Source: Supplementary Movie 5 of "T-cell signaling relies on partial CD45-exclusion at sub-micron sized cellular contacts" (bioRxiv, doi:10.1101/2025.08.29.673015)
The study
The authors film human primary CD8+ T cells touching living tumour cells and test how adhesion proteins and T-cell receptor (TCR) ligand affect the early contacts and signalling.

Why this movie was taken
It is the condition with TCR ligand but without added ICAM-1; companion movies lack the ligand or add ICAM-1. The targets are a monolayer of U-2 OS osteosarcoma cells, which lack ligands for the integrin LFA-1. Their own CD58 was knocked out and replaced by CD58-HaloTag at normal level. They present a low density (about 1 per µm²) of N-Med ImmTAC, a bispecific protein that binds a gp100 peptide on HLA-A2 and CD3 on the T cell. Panels, left to right: CD58 on the target cells (JF549; cyan in overlay), whose local accumulation is used to mark close contacts; CD45 on the T cells (SiR-antibody; magenta), used as a T-cell surface marker; overlay; brightfield. Widefield epifluorescence, 37 °C, maximum projection of 17 planes. Clock min:s, 00:00 to 16:40, about 20 s per frame. Scale bar 5 µm.

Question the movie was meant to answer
How do the T cells behave on these targets, and where, when and how does the CD58 signal change beneath them?

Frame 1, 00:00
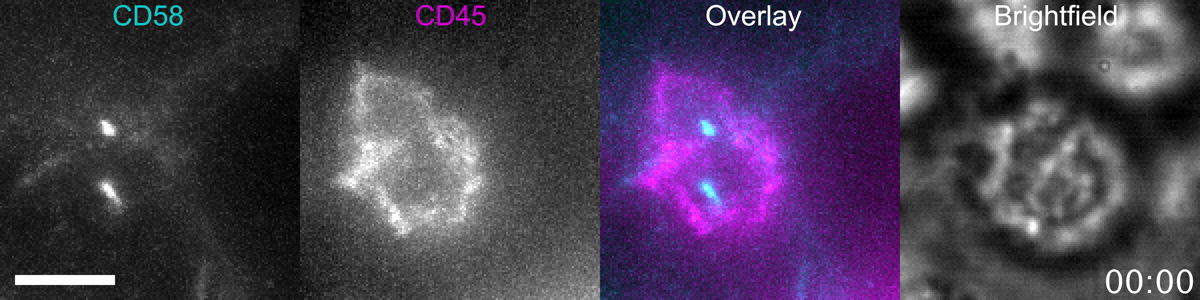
A human CD8+ T cell is probing an osteosarcoma cell through small, separate close contacts. CD2 on the T cell binds CD58 on the target, and this pair spans a gap of about 14 nm, similar to that of the TCR with its ligand. Close contacts should therefore let the TCR engage the ImmTAC-marked peptide–HLA while tending to exclude the large phosphatase CD45, which favours TCR phosphorylation. CD58 diffuses in the target membrane and is trapped where CD2 binds it, so its local brightness reports contact. Without an LFA-1 ligand, the T cell lacks its main integrin anchor. The experiment asks whether CD2–CD58 and sparse TCR ligand can still build and organise an interface.

Contact has already begun in this first frame. Two compact CD58 accumulations, each about 1 µm long, lie within the CD45 outline, while CD58 elsewhere on the target is dim apart from faint streaks, probably membrane folds or edges. The T cell has an angular, lobed surface, with a rounded body in brightfield and a CD45-bearing lobe beside it, suggesting active protrusion rather than even spreading. The contacts are probably made by narrow protrusions. Because this is a maximum projection, CD45 from other heights overlies them, so its exclusion cannot be judged here.

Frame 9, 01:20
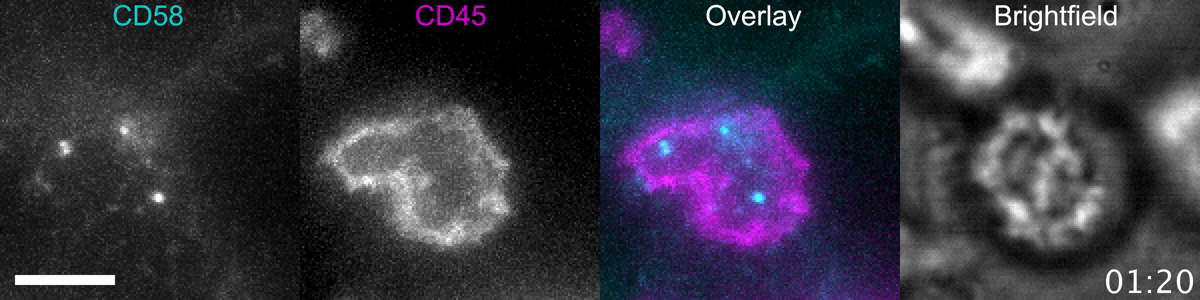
The T cell is still searching: it makes and loses small close contacts while its surface reshapes, and has not built a single interface. Over 80 s the two elongated CD58 accumulations break up into a scatter of small puncta by 00:40. By 01:20 only three compact spots remain, with a little diffuse signal near the upper one. One of them is new: it appears as the CD45-bearing edge spreads outward, brightens by 01:00 and now lies within the lobe left when the neighbouring edge pulls in. New protrusions therefore create contacts, and some outlast nearby retraction.

The round brightfield body changes much less than the CD45 outline, so thin, probably actin-driven protrusions are doing the exploring. CD58 that dims at one site is probably released from CD2 as that contact narrows or detaches, then diffuses away. Sparse ImmTAC may already be engaging TCRs, but no contact has grown steadily, so nothing yet shows a sustained response. Without an integrin ligand, weak anchorage could contribute to this turnover, though this movie alone cannot test that.

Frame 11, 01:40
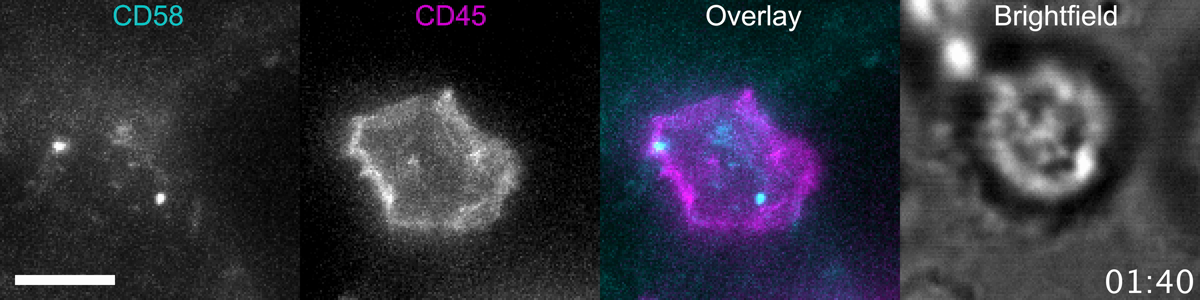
The T cell is redistributing its surface around contacts that stay put. The lobe around the left contact pulls in while membrane advances across the neighbouring notch, so the CD45 outline changes within 20 s from two-lobed to a compact polygon. Two CD58 spots barely move relative to the target. One now lies at a corner of the T-cell edge instead of inside the lobe, as expected if CD2–CD58 binding holds the membrane there while cortical tension draws the rest inward. Another corner has no bright CD58, so corners may also simply be protrusion sites.

The upper contact behaves differently: its compact peak gives way to a fainter, granular patch about 1–2 µm across. CD58 may be dispersing as the contact loosens, or several weak contacts may be forming under the spreading membrane; the next frames should distinguish these. Even without an LFA-1 ligand, some contacts therefore survive edge movement, but none has yet expanded into a continuous interface.

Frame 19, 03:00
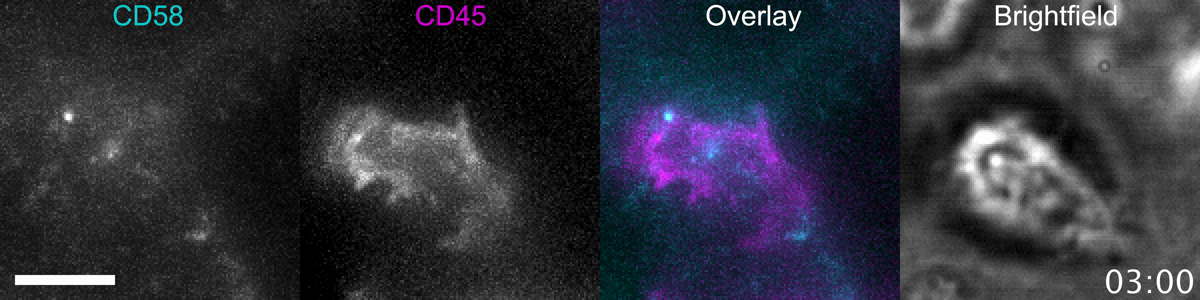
The T cell now drops its early contacts and elongates, still searching rather than settling. At 02:00 its edge spreads past the left contact, and the granular patch sharpens into a compact spot, with small puncta leading toward the lower contact. This gain is brief: by 02:20 the lower contact and the sharpened spot have largely faded, and by 02:40 accumulated CD58 is at its weakest so far, down about eightfold from its peak at 00:20. The contacts I described as staying put therefore held for only about 60–80 s each before release.

The left spot seems to shift inward by about 1 µm per frame until 02:40 while dimming. Retrograde actin flow could drag CD2-bound CD58 this way, though a new contact replacing the old one would look similar.

By 03:00 the round body has stretched into a blunt, ruffled end and a tapered tail, suggesting motile polarity. A new CD58 spot sits at the edge of the blunt end, probably the front, where fresh protrusions would touch the target. Any TCR triggering so far has not visibly stopped exploration.

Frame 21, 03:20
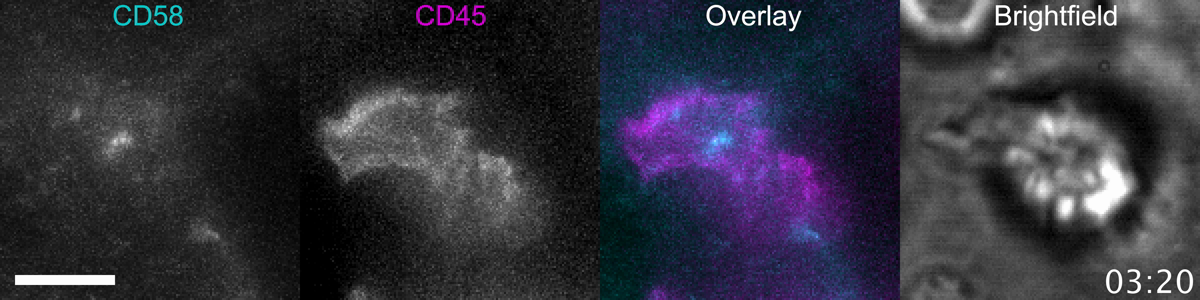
The T cell reorganises again: its body pulls back toward the former tail while a thin, CD45-bearing sheet stays spread where the blunt end was. In brightfield the elongated body rounds up and shifts about 2 µm, leaving the flat sheet with a narrow process at its far end. The polarity I inferred at 03:00 was therefore unstable, and calling the blunt end the front was premature. Actomyosin contraction probably pulled the body back while the sheet stayed spread on the target.

CD58 at the sheet's edge dims almost in place, so that contact lasted only about a frame at full strength. The faint central contact instead brightens and lengthens to about 1–1.5 µm where sheet and body meet. CD2 is probably trapping more CD58 as membrane settles closer there; inward transport from the edge is less likely, since a remnant stays behind. The streak near the old tail persists but could be a fold in the target membrane.

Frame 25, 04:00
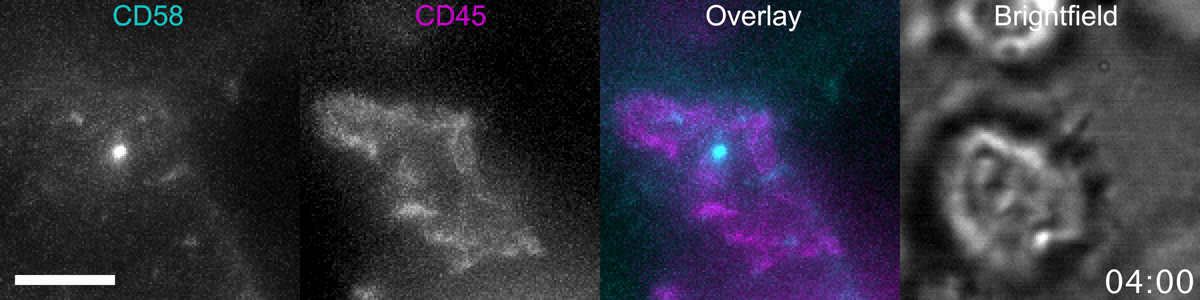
The T cell now builds its strongest contact since the first minute, and that contact holds while the cell moves around it. By 03:40 the elongated central CD58 patch has condensed into a much brighter spot under 1 µm across, and at 04:00 it sits in nearly the same place. The gain in peak brightness within 20 s suggests that CD2 captured more CD58, while actin or membrane rearrangement probably compacted the patch. It holds slightly less CD58 than the larger of the two contacts at 00:00, so the cell is recovering adhesion it had lost. TCR signalling could be strengthening this contact, but two frames cannot show that.

Near the old tail, a second compact spot flares at 03:40 and has mostly faded by 04:00. It replaces the streak there, so that streak was more likely a changing contact than the target fold I suggested.

The round body shifts by about 2 µm, leaving spiky processes, perhaps retraction fibres, on the side it left. CD45-bearing membrane also fills the notch between sheet and body, so the cell still remodels around an apparently anchored point.

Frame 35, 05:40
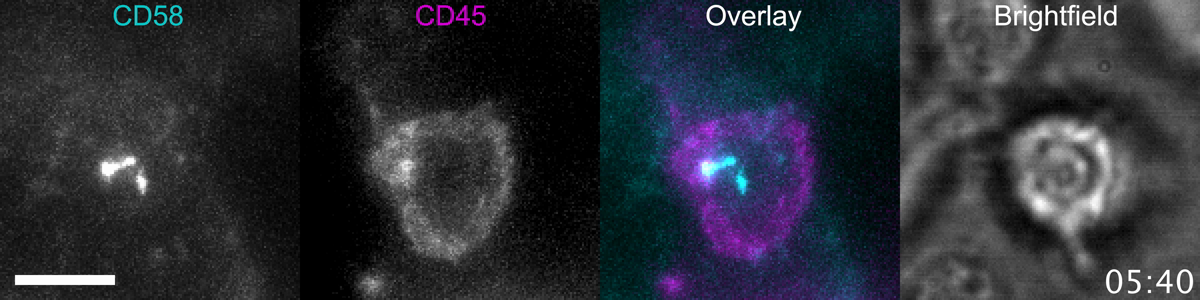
The T cell now keeps and enlarges a contact instead of dropping it: the central CD58 accumulation lasts through the whole 100 s and stays within about 1 µm. It widens by 04:40, while a contact near the cell's far edge flares and largely fades by 05:00. Small puncta then appear beside the survivor and, by 05:40, CD58 forms a bright, bent patch nearly 2 µm long with a second elongated patch next to it. CD2 is probably capturing more CD58 as neighbouring contacts grow and partly merge.

The cell is still restless, rounding, stretching until 05:20, then rounding again with a thin trailing process. Its CD45 outline becomes smoother and more compact, so protrusion may be giving way to contraction around this anchor. TCR signalling could drive that change, but it is not measured. CD45's dark centre is no proof of exclusion: a rounded cell's rim looks brighter in projection, and the CD58 patch partly overlaps a CD45-rich lobe.

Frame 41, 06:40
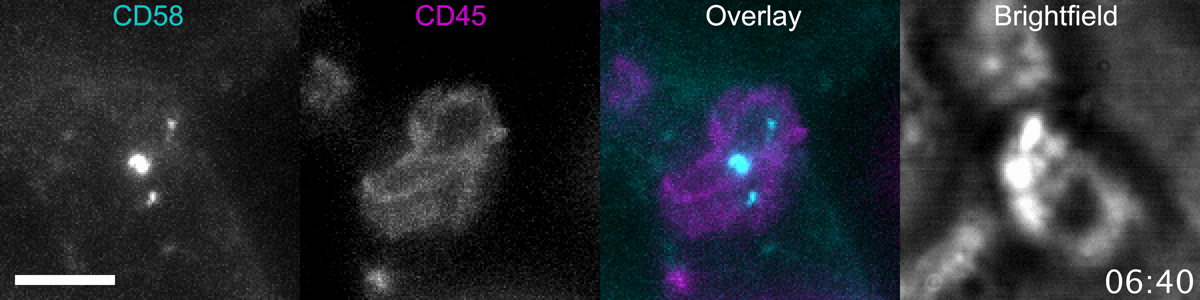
The T cell gathers its main contact into one focus and anchors it there while the rest of its surface is rebuilt. Between 05:40 and 06:00 the bent CD58 patch and its neighbour become a single bright spot about 1 µm across, which then moves little. Actin-driven transport of CD2-bound CD58 could have merged them inward, or the outer part may have detached as the inner part grew.

The CD45 outline spreads with a ruffled edge at 06:00, narrows, and is two-lobed by 06:40 with the focus at the junction. My suggestion that protrusion was giving way to contraction was therefore premature. Two satellite CD58 spots strengthen about 2 µm from the focus at 06:40, so probing continues alongside the stable contact.

A small CD45 spot coincides with the focus at 06:00, weakens, and is not distinct by 06:40. Bleed-through alone would not fade while CD58 stays bright, so CD45 may be leaving, though projection cannot establish exclusion.

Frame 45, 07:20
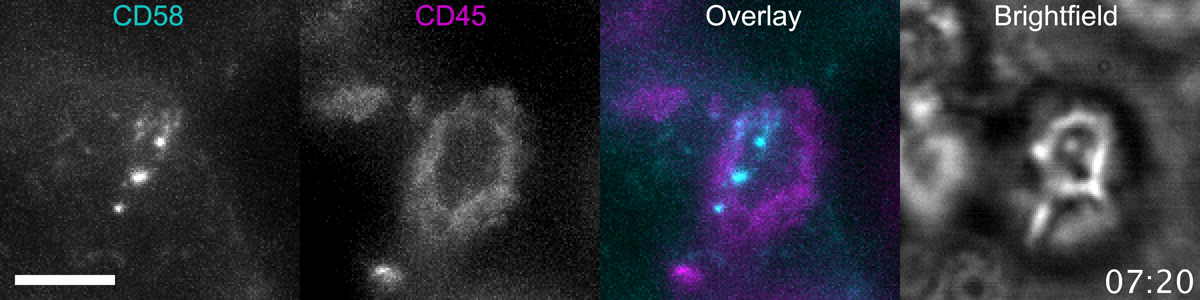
The T cell stops relying on one focus and spreads its adhesion over several contacts. By 07:00 the focus has dimmed and elongated, another bright spot lies about 1.5 µm away, and the upper satellite has become a granular, branching chain. The focus may have split, or fresh contacts may have captured CD58 as ruffled membrane advanced; their speed within 20 s fits either. The gathering I described at 06:40 was therefore reversible.

By 07:20 the chain has largely dispersed into faint grains, but three compact spots remain in a line leading to the cell edge. The middle one lies near the old focus, so part of that anchor probably survives. In brightfield the cell stretches, then contracts into a compact body with a thin process and flat lobe behind, probably by actomyosin tension.

CD45 now forms an oval ring, but the CD58 contacts run along one side instead of filling its dim centre, so the ring probably reflects the cell's rim, not an organised synapse.

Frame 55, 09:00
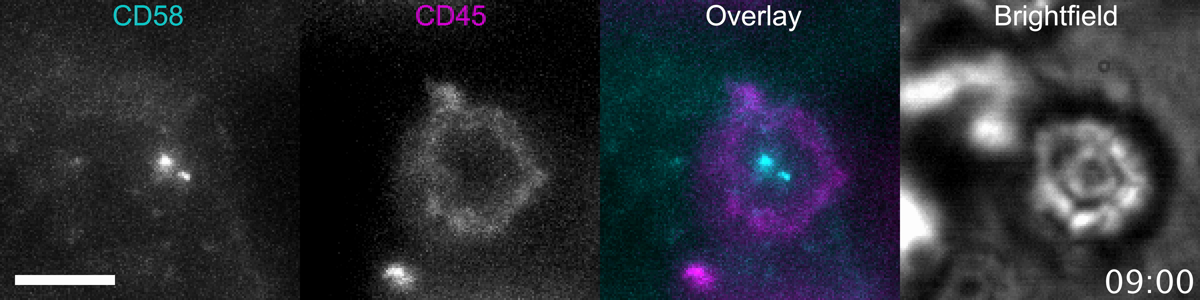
The T cell concentrates its adhesion beneath its centre after another bout of spreading, and now comes closer to an organised interface than before. At 07:40 its CD45 outline broadens while CD58 forms a streak about 4 µm long, probably contact along a ridge of membrane. By 08:00 the streak has broken into separate spots as the surface distorts. At 08:20 a bright cluster forms where the cell then rounds up. Outlying contacts fade by 08:40, leaving two spots about 1 µm apart that persist to 09:00.

Inward actin flow may have gathered CD2-bound CD58, but peripheral contacts could equally have detached while a central one grew. The old focus, which I thought partly survived at 07:20, holds its place only until 08:00, so the present pair probably descends from the neighbouring spot.

CD58 now lies in the CD45-dim centre, unlike at 07:20. That fits CD45 exclusion, but the zone is far wider than the contacts and the cell is round, so rim projection remains likely.

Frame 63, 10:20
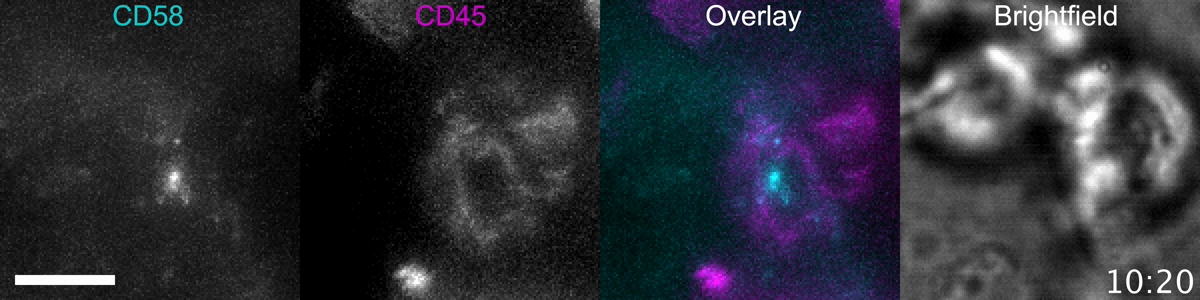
The T cell now holds one central contact for the whole 80 s while it makes and loses others around it, so its position is steady although its CD58 is not growing. The two CD58 spots give way by 09:20 to a single bent patch, which loses about a third of its signal by 09:40, condenses by 10:00 and regains a granular tail at 10:20, drifting less than about 1 µm overall. Continued CD2 binding probably retains the remaining CD58 there. Meanwhile a granular arc of weaker contacts forms beneath the spread upper edge and mostly fades by 10:20 without visibly streaming inward, which favours local detachment over transport. At 10:00 the cell therefore holds less CD58 in contacts than at any time since 03:20.

The cell body stays mobile: it elongates, rounds up, then shifts more than 2 µm sideways by 10:20, leaving the anchor in place. CD45 now forms a narrower oval around the focus, offset from that body. Rim projection of the round body alone therefore explains it less well than at 09:00, although a hollow lobe could still mimic CD45 exclusion.

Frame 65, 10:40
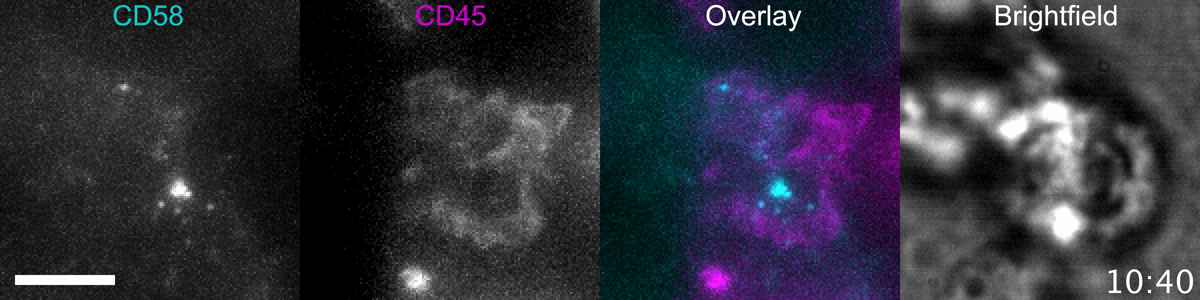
The T cell strengthens its anchor and swings back over it while sending out fresh protrusions to probe. The central CD58 focus brightens into a compact, lobed cluster, shifting only about 0.5 µm, so CD2 is probably capturing more CD58 as closely spaced contacts grow and merge. Its granular tail is gone, and three discrete puncta now lie about 1–1.5 µm away along one side. They could be new microcontacts or fragments of that tail; 20 s sampling cannot tell.

CD45-bearing membrane spreads outward at the upper edge, where a new CD58 punctum appears about 6 µm from the focus, with faint grains between them. Even a strengthening contact therefore does not stop exploration, and any TCR signalling it supports remains unmeasured.

The body moves roughly 2 µm back toward the anchor and rounds up, perhaps through cortical contraction. The CD45 oval opens into a crescent, with the focus still in its dim interior. Such quick remodelling suggests that the oval was mainly surface folds and lobes, although local CD45 exclusion remains possible.

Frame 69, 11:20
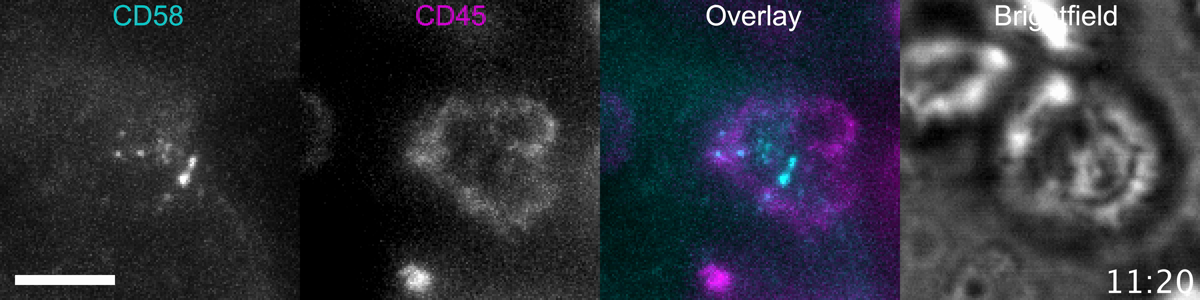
The T cell remodels its anchor while gathering its spread surface back around it, so the contact persists but not as one growing focus. By 11:00 the compact CD58 cluster has stretched into a chain about 2 µm long, with its brightest part about 1 µm from the old focus. By 11:20 a narrower two-spot bar remains, still nearly 2 µm from end to end with its two peaks about 1 µm apart, and the side puncta have mostly faded. New CD2–CD58 capture at one end with detachment at the other would explain this, although actin could also have pulled the contact apart.

The upper CD45 lobe shrinks to a small bulge, then is absorbed into a compact, angular outline. CD58 puncta beneath it reappear closer to the anchor, ending as a row from a pointed edge; retrograde flow could carry them, but contacts replaced as the edge retracts fit too. Puncta under the opposite corner last one frame.

The two-part body becomes one broad, rounded form. Cortical contraction could draw it together, but the refractile part adjoins a neighbouring cell and may be that cell pressing on it and then leaving. CD45 closes into a ring at 11:00, then reshapes, still favouring surface geometry over stable exclusion.

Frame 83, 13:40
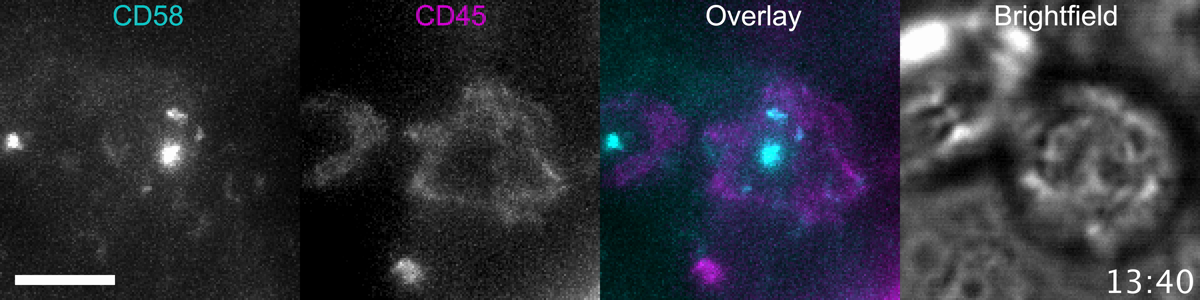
The T cell rebuilds its anchor by first breaking it into many microcontacts and then consolidating it into a stronger focus at about the same site. The two-spot CD58 bar becomes a chain about 2–3 µm long by 12:00, then a granular cluster with satellite puncta at 12:20–12:40. By 13:20 one compact spot dominates, and at 13:40 it is brighter, about 1 µm across, with a second elongated contact about 2 µm away. CD2 probably captured more CD58 as neighbouring contacts merged, though selective growth of one while others detached would look similar.

CD45-bearing membrane spreads, contracts, ruffles and spreads again while the anchor site drifts only about 1 µm. This turnover points to local renewal rather than one permanent contact. The focus lies in a CD45-dim interior, but projection still prevents calling it exclusion.

A neighbouring T cell also shows a bright CD58 spot from 12:20 onward, so strong accumulation without an LFA-1 ligand is not peculiar to this cell.

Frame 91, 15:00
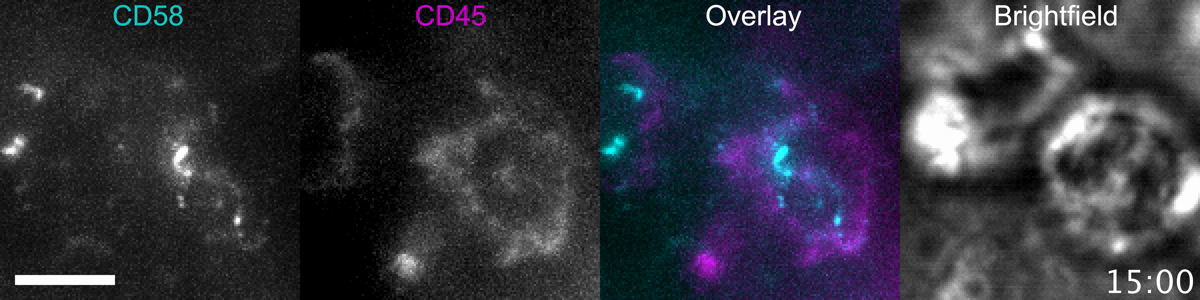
The T cell keeps its main anchor but reshapes it, while its body shifts and it starts new contacts on the side it moves toward. The compact CD58 focus of 13:40 becomes a cluster of small lobes by 14:20, then a wedge, and by 15:00 a bright, curved bar about 1.5 µm long, displaced by less than 1 µm. That consolidation was therefore brief. CD2 probably binds CD58 at several closely spaced microcontacts that merge and separate.

The second contact disperses into a granular trail and fades. Scattered puncta on the opposite side become clearer at 14:40, then a faint arc links the bar to one bright spot about 4 µm away. This could be contact along a membrane ridge or puncta being carried by actin flow.

The body moves about 1 µm, leaving the anchor toward the ring's inner side, and CD45 partly fills the dim interior. That again argues against a stable exclusion zone.

The neighbouring T cell spreads and gains a second strong CD58 contact, so multifocal adhesion is shared.

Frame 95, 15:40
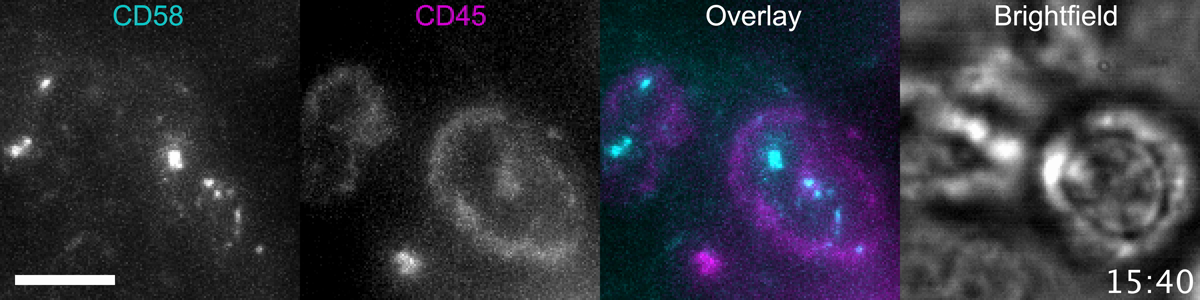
The T cell consolidates its main anchor and holds a line of smaller contacts beside it while its surface smooths around them. By 15:20 the curved CD58 bar becomes a compact focus with a thin tail; by 15:40 the tail is gone and the focus, about 1 µm across, has drifted less than about 0.4 µm. The faint arc resolves into discrete puncta about 2–4 µm away, and several keep their positions between frames. CD2 is therefore probably trapping CD58 at local contact sites, which weakens my suggestion at 15:00 that actin flow was carrying these puncta.

The pointed CD45 outline rounds into a smooth oval, probably as cortical tension retracts protrusions, while the body barely moves. The main focus lies in a CD45-dim region, but two bright puncta overlap a central CD45 patch. That patch may be a fold or internalised CD45 above them, so CD45 exclusion remains unresolved.

The neighbouring T cell also rounds up, then becomes two-lobed, while keeping both strong contacts.

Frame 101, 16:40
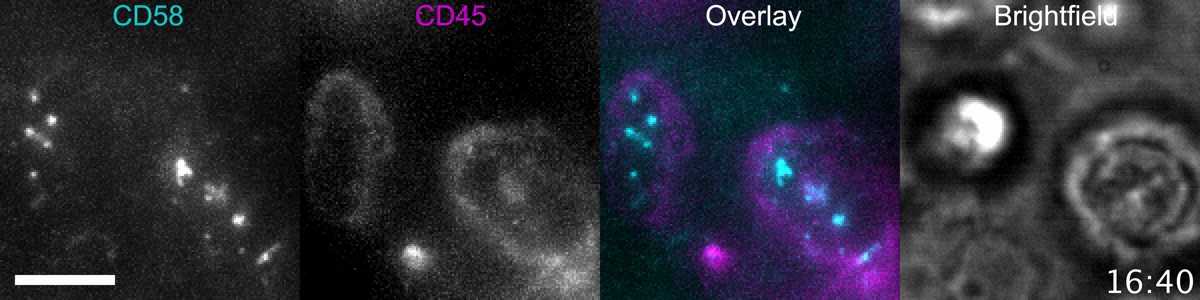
The T cell ends the movie still holding several separate close contacts, not one synapse-like interface. Its main CD58 focus lengthens by 16:00, loosens into a dimmer granular patch at 16:20 and brightens again into a lobed cluster by 16:40, drifting less than 1 µm. CD2 is probably capturing CD58 again as small contacts re-form at a favoured site. The neighbouring puncta become a granular cluster and a compact spot near their earlier positions, so these sites also persist while their contacts turn over. At the far edge, a faint streak brightens, extending the row to about 6 µm.

The granular cluster still overlaps the central CD45 patch while the brightest focus does not, so bleed-through is unlikely; a membrane fold or internalised CD45 remains possible.

The neighbouring T cell's strong contacts, maintained at 15:40, give way to about five small puncta as its body rounds up beside them, probably through contraction. Even 16 minutes of sparse ligand has therefore not visibly produced a continuous interface, although TCR signalling is unmeasured.

